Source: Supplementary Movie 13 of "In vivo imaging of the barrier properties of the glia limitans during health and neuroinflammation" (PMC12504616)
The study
The authors made a knock-in mouse in which the water channel aquaporin-4 is fused to the red protein mRuby3, marking the glia limitans (the astrocyte layer bordering brain and spinal cord tissue), and use two-photon microscopy in living, anaesthetised mice to locate immune cells relative to it.

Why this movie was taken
It follows CD8 T cells in the immune surveillance condition (title card). Female reporter mice received naive GFP+ OT-I T cells, which recognise ovalbumin, then a peripheral infection with LCMV-OVA virus; these mice have no ovalbumin in the CNS. The cervical spinal cord was imaged through a window about 6-7 days after infection. Green: OT-I cells. Red: AQP4-mRuby3. Whether the mouse also carries VE-cadherin-GFP is not certain. In the two-panel part, left is the view from above (XY maximum projection), right the side view (YZ maximum projection), tissue surface towards the top. A blue circle marks a region. Scale bars 10 µm. A clock is printed, probably min:s; there may be several segments.

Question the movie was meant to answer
Where are the T cells relative to the red layer, and how do they move there?

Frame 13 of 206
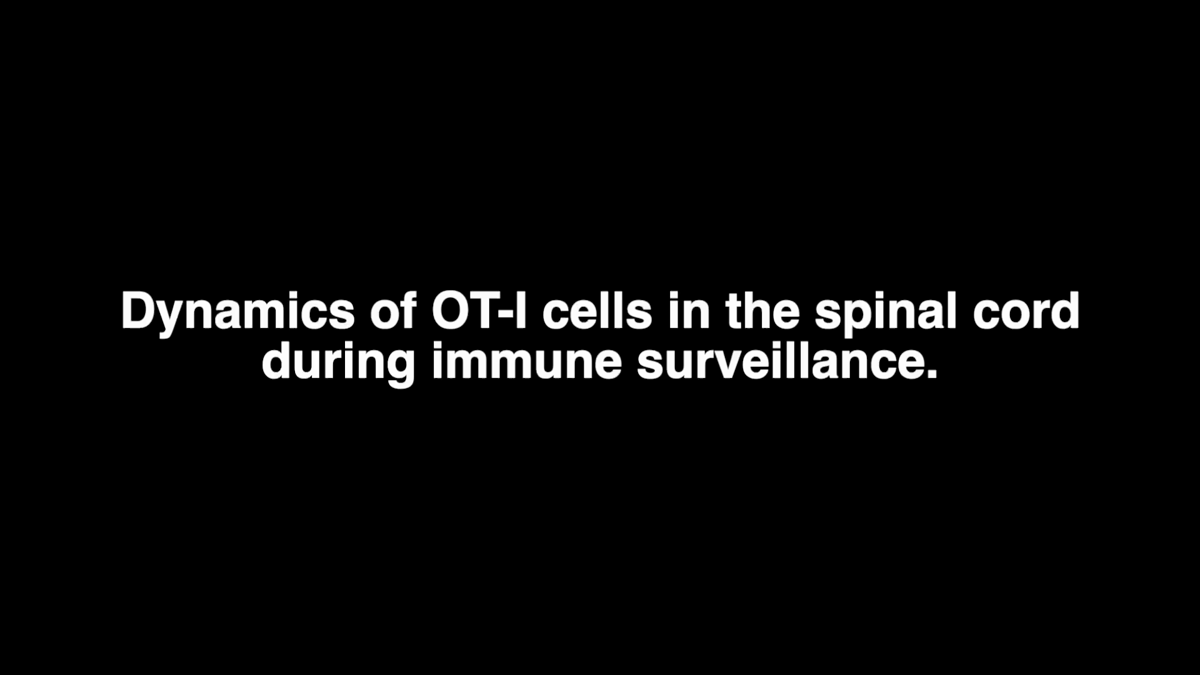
The system is the border of the mouse spinal cord, where activated CD8 T cells patrol for antigen. At the surface, astrocyte endfeet and their basement membrane form the glia limitans, which separates the cord parenchyma from the pia and the cerebrospinal fluid-filled subarachnoid space; a similar layer ensheathes penetrating vessels. Aquaporin-4 is concentrated in the endfoot membrane facing these borders, so AQP4-mRuby3 marks the astrocytic edge of the barrier, though not the basement membrane itself.

The GFP+ OT-I cells were primed outside the CNS by LCMV-OVA and should now be circulating effectors. Work in other models indicates that activated T cells can leave CNS vessels using integrins without local antigen, but usually need antigen re-encounter on presenting cells to stay and cross the glia limitans. With no ovalbumin in this CNS, I would expect the cells to crawl inside vessels or in the leptomeningeal spaces and mostly remain outside the astrocyte layer. The side view will be the critical test, since overlap from above cannot separate cells over the barrier from cells beneath it.

So far the title card establishes only the condition, immune surveillance; no cell or barrier is visible yet, so the T cells' position and motility remain open.

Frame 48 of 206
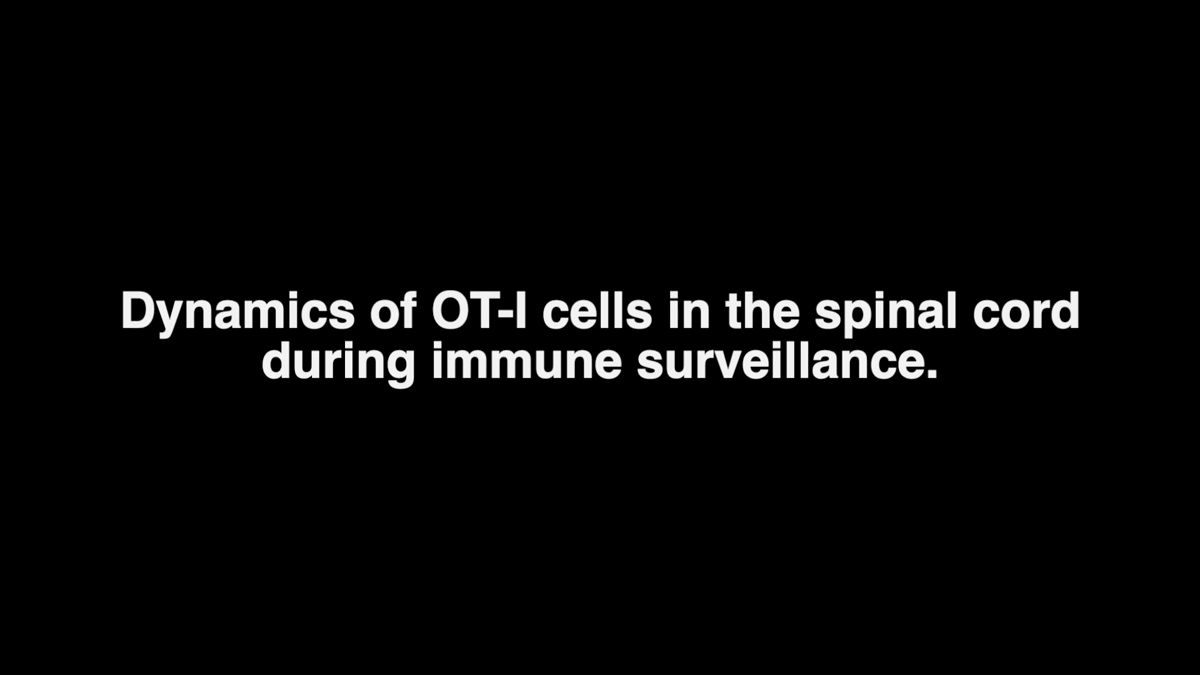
The OT-I cells and the glia limitans are still not in view: the title card continues, so this interval adds nothing about where the T cells sit relative to AQP4-mRuby3 or how they move. No biological time has been sampled either, and the expectation that they stay mostly outside the astrocyte layer remains untested.

When imaging begins, speed and shape should help separate the possibilities. In other two-photon studies, effector T cells crawl at several micrometres per minute with an elongated, changing body, whereas cells carried by blood flow appear only as brief flashes or streaks. A cell held by antigen recognition typically slows and rounds up, which I would not expect to be common here without ovalbumin. Slowing alone would not prove recognition, though, because adhesion or confinement could also cause it.

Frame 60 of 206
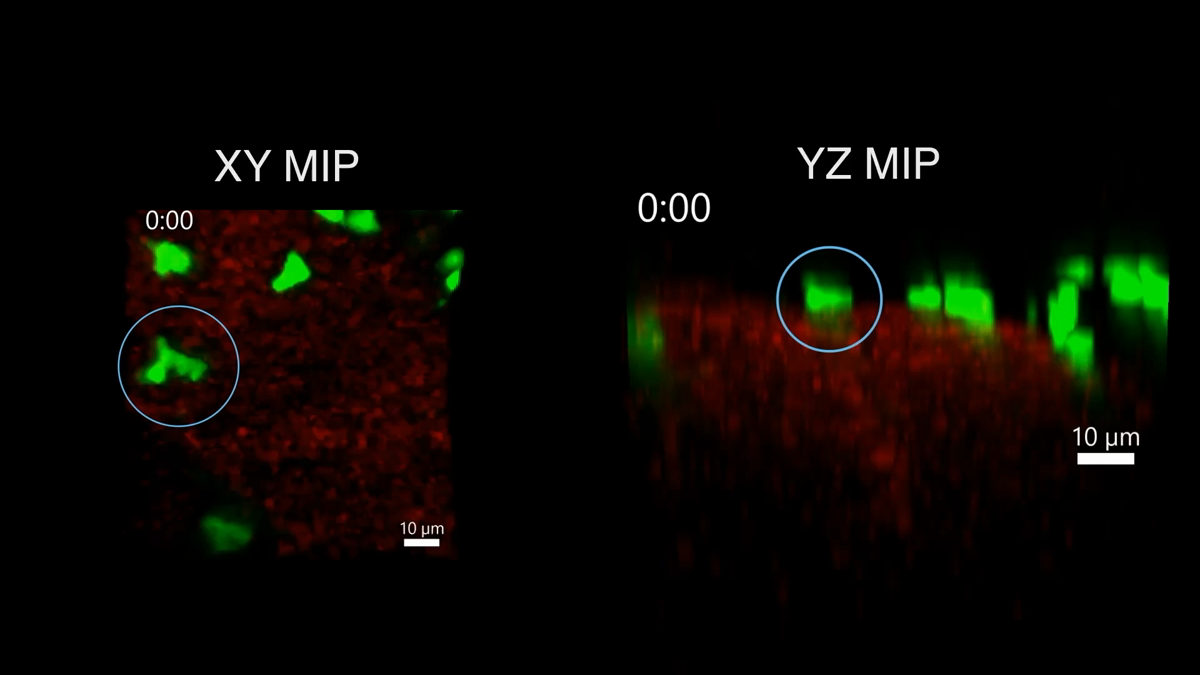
Activated OT-I cells have reached the border of the spinal cord, and at 0:00 most lie on the outer face of the glia limitans, where the leptomeninges are. In the side view the circled cell rests on the upper edge of AQP4-mRuby3, and most neighbours sit at or above that edge. Cells that look deeper lie toward the two ends of the field, at least one where the surface slopes down. Projection across a curved surface and blur along depth could make these overlap the astrocyte layer, so I would not call that crossing.

The circled cell has a lobed body with several blunt protrusions, while others are more compact. Such a shape suggests an active actin cortex, probably probing or changing direction, but one time point cannot show movement. These positions fit the expectation that cells stay outside without local antigen. Whether any are inside pial vessels is unresolved, as no vessel wall is identifiable.

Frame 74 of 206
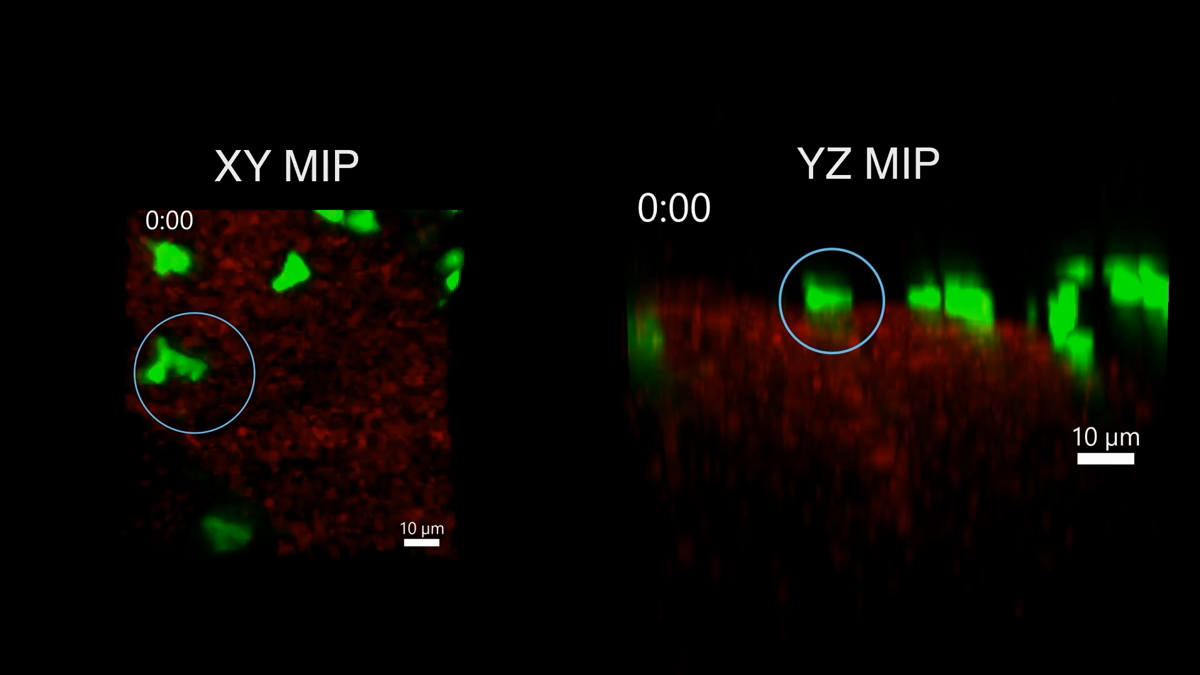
The OT-I cells and the glia limitans show the same single moment as before: the clock stays at 0:00, and every cell keeps its outline and its position on AQP4-mRuby3. Only the marker circle shifts, so this is a held time point and says nothing about whether the cells are arrested or crawling.

The marked cell does show one detail that matters for the barrier question. Its bright body sits at the outer edge of the astrocyte layer, while a fainter GFP haze extends a few micrometres below that edge. A thin process pushing between endfeet could look like this, but so could the axial blur of two-photon imaging, which is the simpler reading because neighbouring cells have similar soft lower borders. A real crossing should bring the bright cell body itself below the AQP4 edge over successive time points, and that cannot be judged yet.

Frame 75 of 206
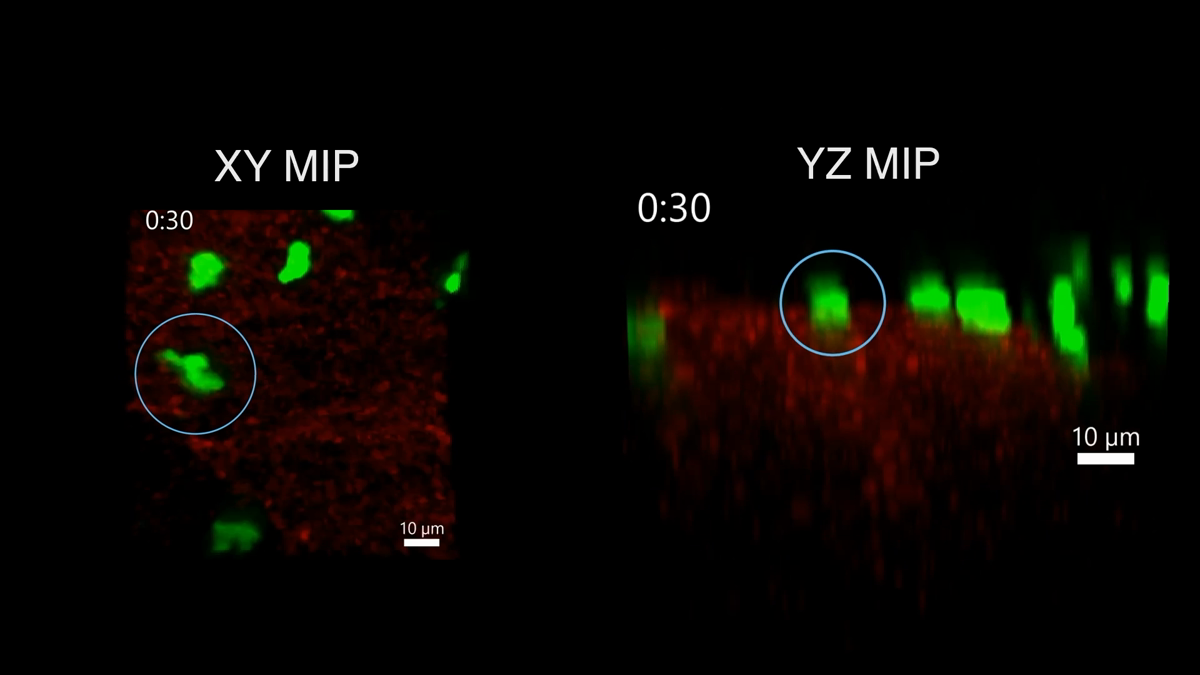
The OT-I cells are actively crawling along the outer face of the glia limitans: within 30 s they change shape and shift by very different amounts while AQP4-mRuby3 stays in place, which tissue drift alone would not produce. The cell nearest the circled one appears to move about 10 µm, if it is the same cell, and the circled cell's body shifts about 7 µm on a similar heading, while another mainly straightens in place. The circled cell drops its three-lobed form and becomes elongated, with a blunt lobe at one end and a thin process at the other. This is probably a front and a retracting uropod, driven by actin protrusion and myosin contraction, though one step cannot establish direction.

In the side view, the circled cell's bright signal now overlaps the AQP4-mRuby3 edge a little more, by only a micrometre or two. That is within axial blur and could reflect reshaping, so it is not evidence of crossing. Such rapid, uneven movement fits scanning without antigen arrest. The shared heading of two cells leaves a common guide or vessel open, and does not reveal whether the cells are inside vessels.

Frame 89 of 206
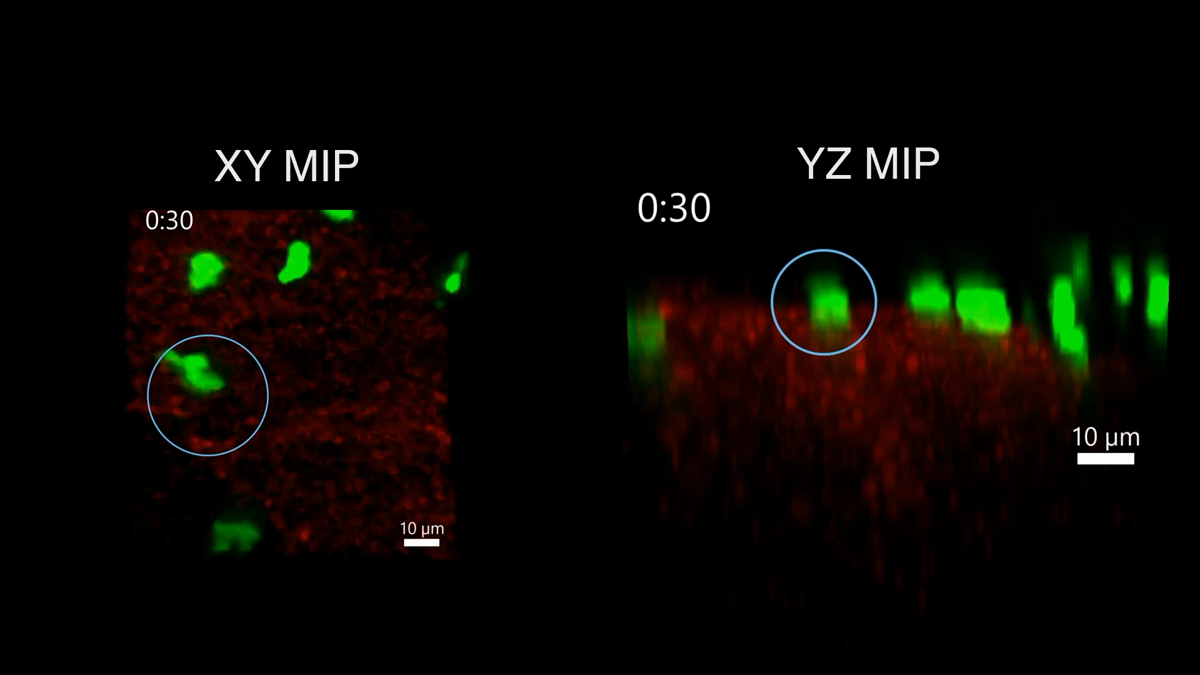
The OT-I cells and glia limitans are still at the 0:30 time point: no cell changes outline or depth, and only the marker circle slides. This hold is not evidence of a pause or antigen arrest. The circle drifts toward the marked cell's blunt end, which may anticipate its next position and would fit a leading blunt lobe with a trailing uropod, but the cell itself must show that.

The held views do help with one cell that looked deep. The dim OT-I cell at the low end of the side view appears to be the dim cell seen from above beside a patch nearly lacking AQP4-mRuby3. There the astrocyte surface may dip or be hidden by an overlying vessel, so the cell can appear below the projected edge while still outside the glia limitans. Its dimness also fits a deeper or shadowed position, so its depth alone does not show entry into the parenchyma.

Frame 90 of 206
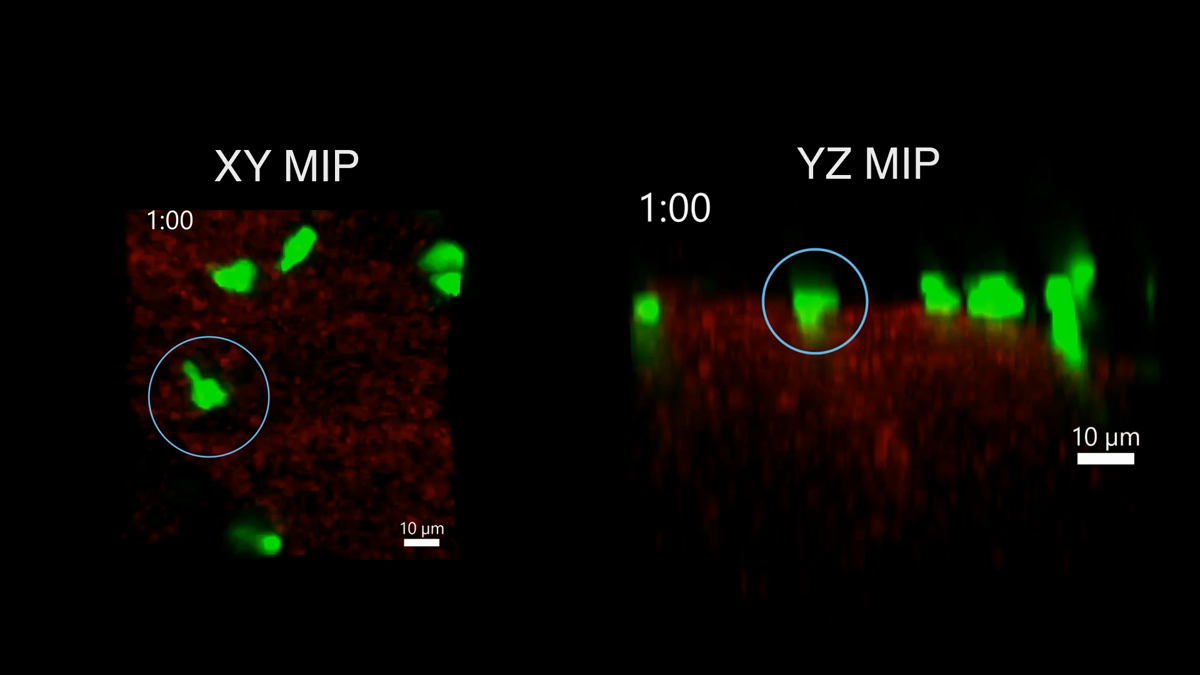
The circled OT-I cell is crawling along the glia limitans with its blunt lobe leading, as the earlier front-and-uropod reading predicted. In 30 s its body advances roughly 6 µm in the direction of that lobe, while a thin process trails toward its former position. This fits actin-driven extension at the front and probably myosin contraction at the rear. A neighbour shifts about 9 µm in a different direction, so neither tissue drift nor flow in a single shared vessel readily explains both.

From the side, the circled cell becomes wedge-shaped. Its broad body stays at the AQP4-mRuby3 edge, with only a dimmer taper a few micrometres below; this could be a probing process or axial blur, so crossing is not shown. Where the dim, deep-looking cell lay, a compact bright body now appears near the edge with dim GFP still beneath and beside it. Either that cell has risen and reshaped, or a second cell has arrived next to it, so the depth of the dim signal remains open. Continued rapid movement fits surveillance without antigen arrest.

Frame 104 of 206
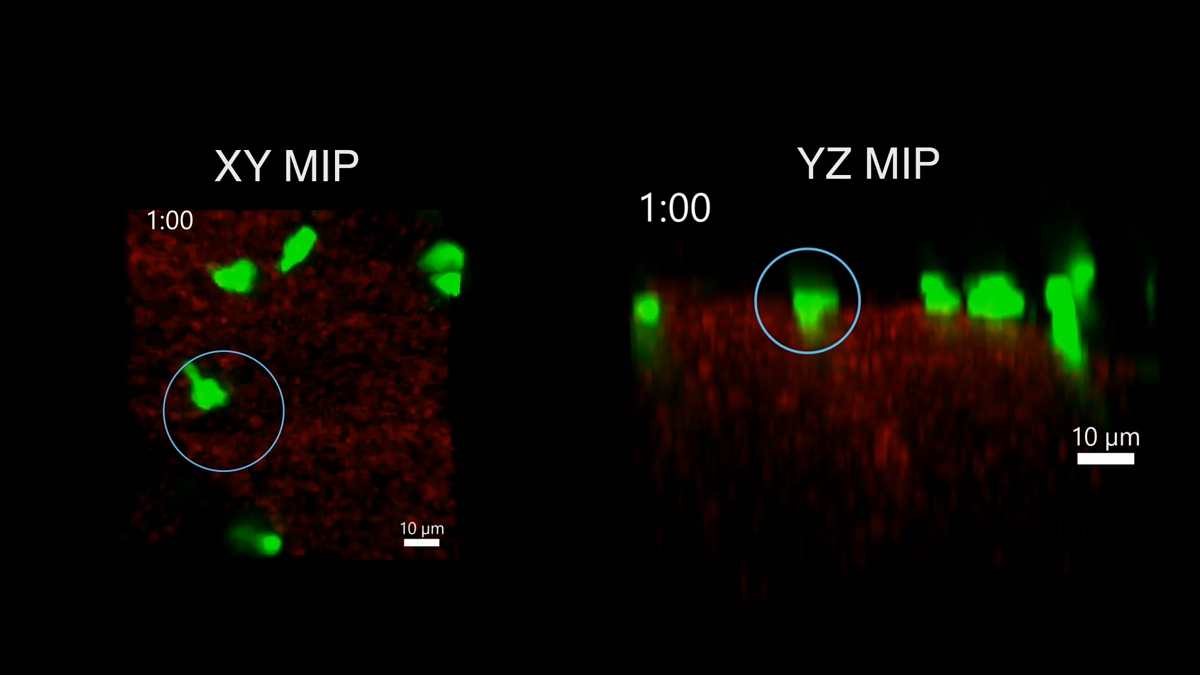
The OT-I cells are still at the 1:00 time point, and neither their shapes nor their contact with AQP4-mRuby3 changes, so this hold says nothing about pausing or antigen arrest. The marker alone slides toward the circled cell's blunt end. This may anticipate further travel in that direction, but only the cell's next position can show whether it persists or turns.

The deepest-reaching cell, where the cord surface slopes away, deserves caution. Its bright body extends roughly 15 µm in depth, more than a faint axial haze would explain, yet AQP4-mRuby3 is weak around it. It could be stretched along the sloping outer face or entering a perivascular space beside a penetrating vessel, and overlapping cells in the projection could also lengthen it. Entry into the parenchyma would need astrocyte signal clearly on its outer side, which is not resolved here.

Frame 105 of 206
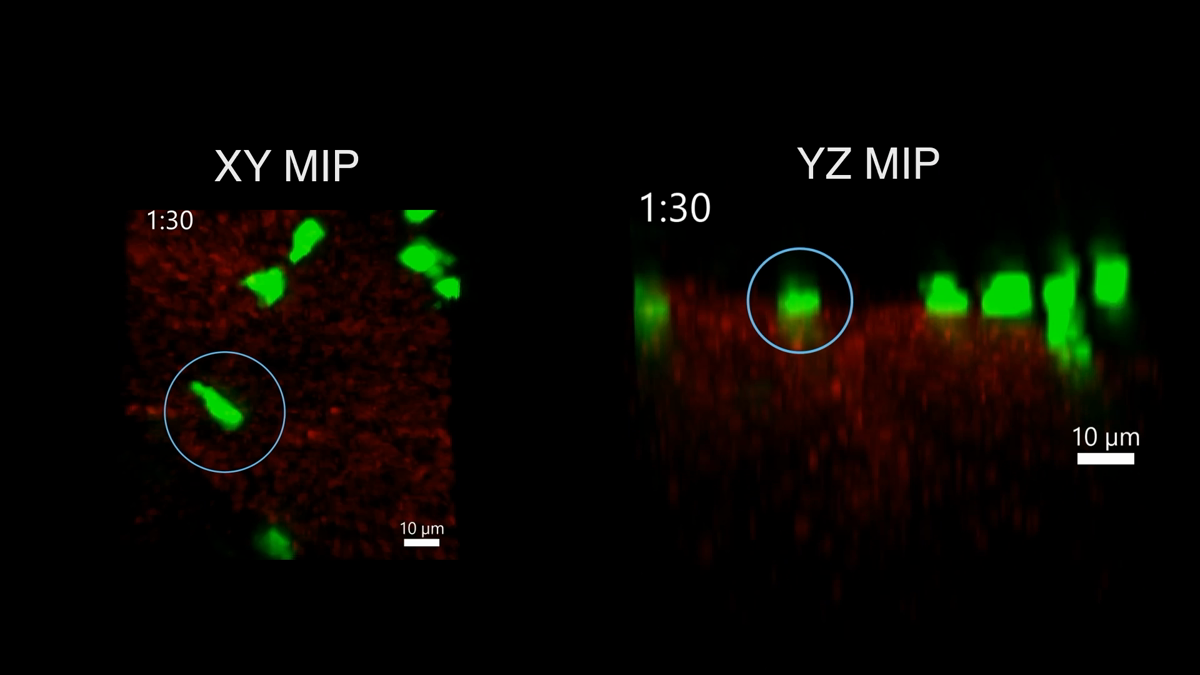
The circled OT-I cell keeps crawling in the same direction along the outer face of the glia limitans. Its front advances roughly 7 µm in 30 s while the trailing process is drawn forward, leaving a narrow, elongated cell. This supports a front-to-rear cycle: actin extends the leading edge, then myosin probably pulls in the uropod. A neighbour shifts about 9 µm on a different heading, so the cells still look motile rather than antigen-arrested.

In the side view, the circled cell's wedge becomes a compact body at the AQP4-mRuby3 edge, with only faint signal beneath. The earlier taper therefore did not develop into a crossing; a withdrawn probe or axial blur could explain it. The deepest signal also shortens and resolves into a main body beside a fainter patch, making overlapping cells or a changing protrusion more plausible than steady entry. Another cell appears at the field's edge, its bright body lying above the astrocyte layer.

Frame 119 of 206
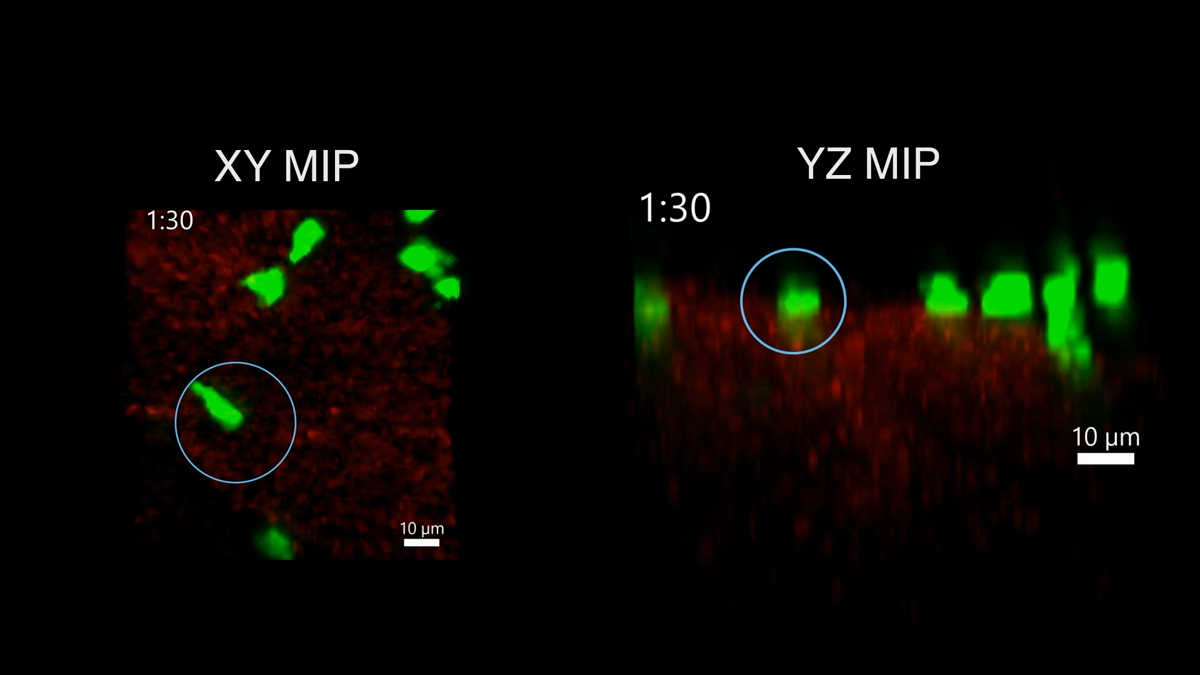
The OT-I cells and the glia limitans are held at 1:30: no cell changes shape, position or depth, so this interval does not show a pause or antigen arrest. Only the marker moves, again toward the circled cell's blunt front, which may anticipate another step the same way.

The steps already seen, about 5-7 µm per 30 s, put this cell near 10-14 µm/min. That is fast for a T cell and within the range reported for motile effectors in other tissues, whereas antigen-engaged cells usually slow well below it. Its nearly straight path over two steps could reflect stable internal polarity, or guidance by a vessel wall or pial collagen fibres, none of which is resolved here. In the side view, AQP4-mRuby3 lies mainly beneath the circled cell's bright body, with no clear layer over it, which supports a position outside the glia limitans.

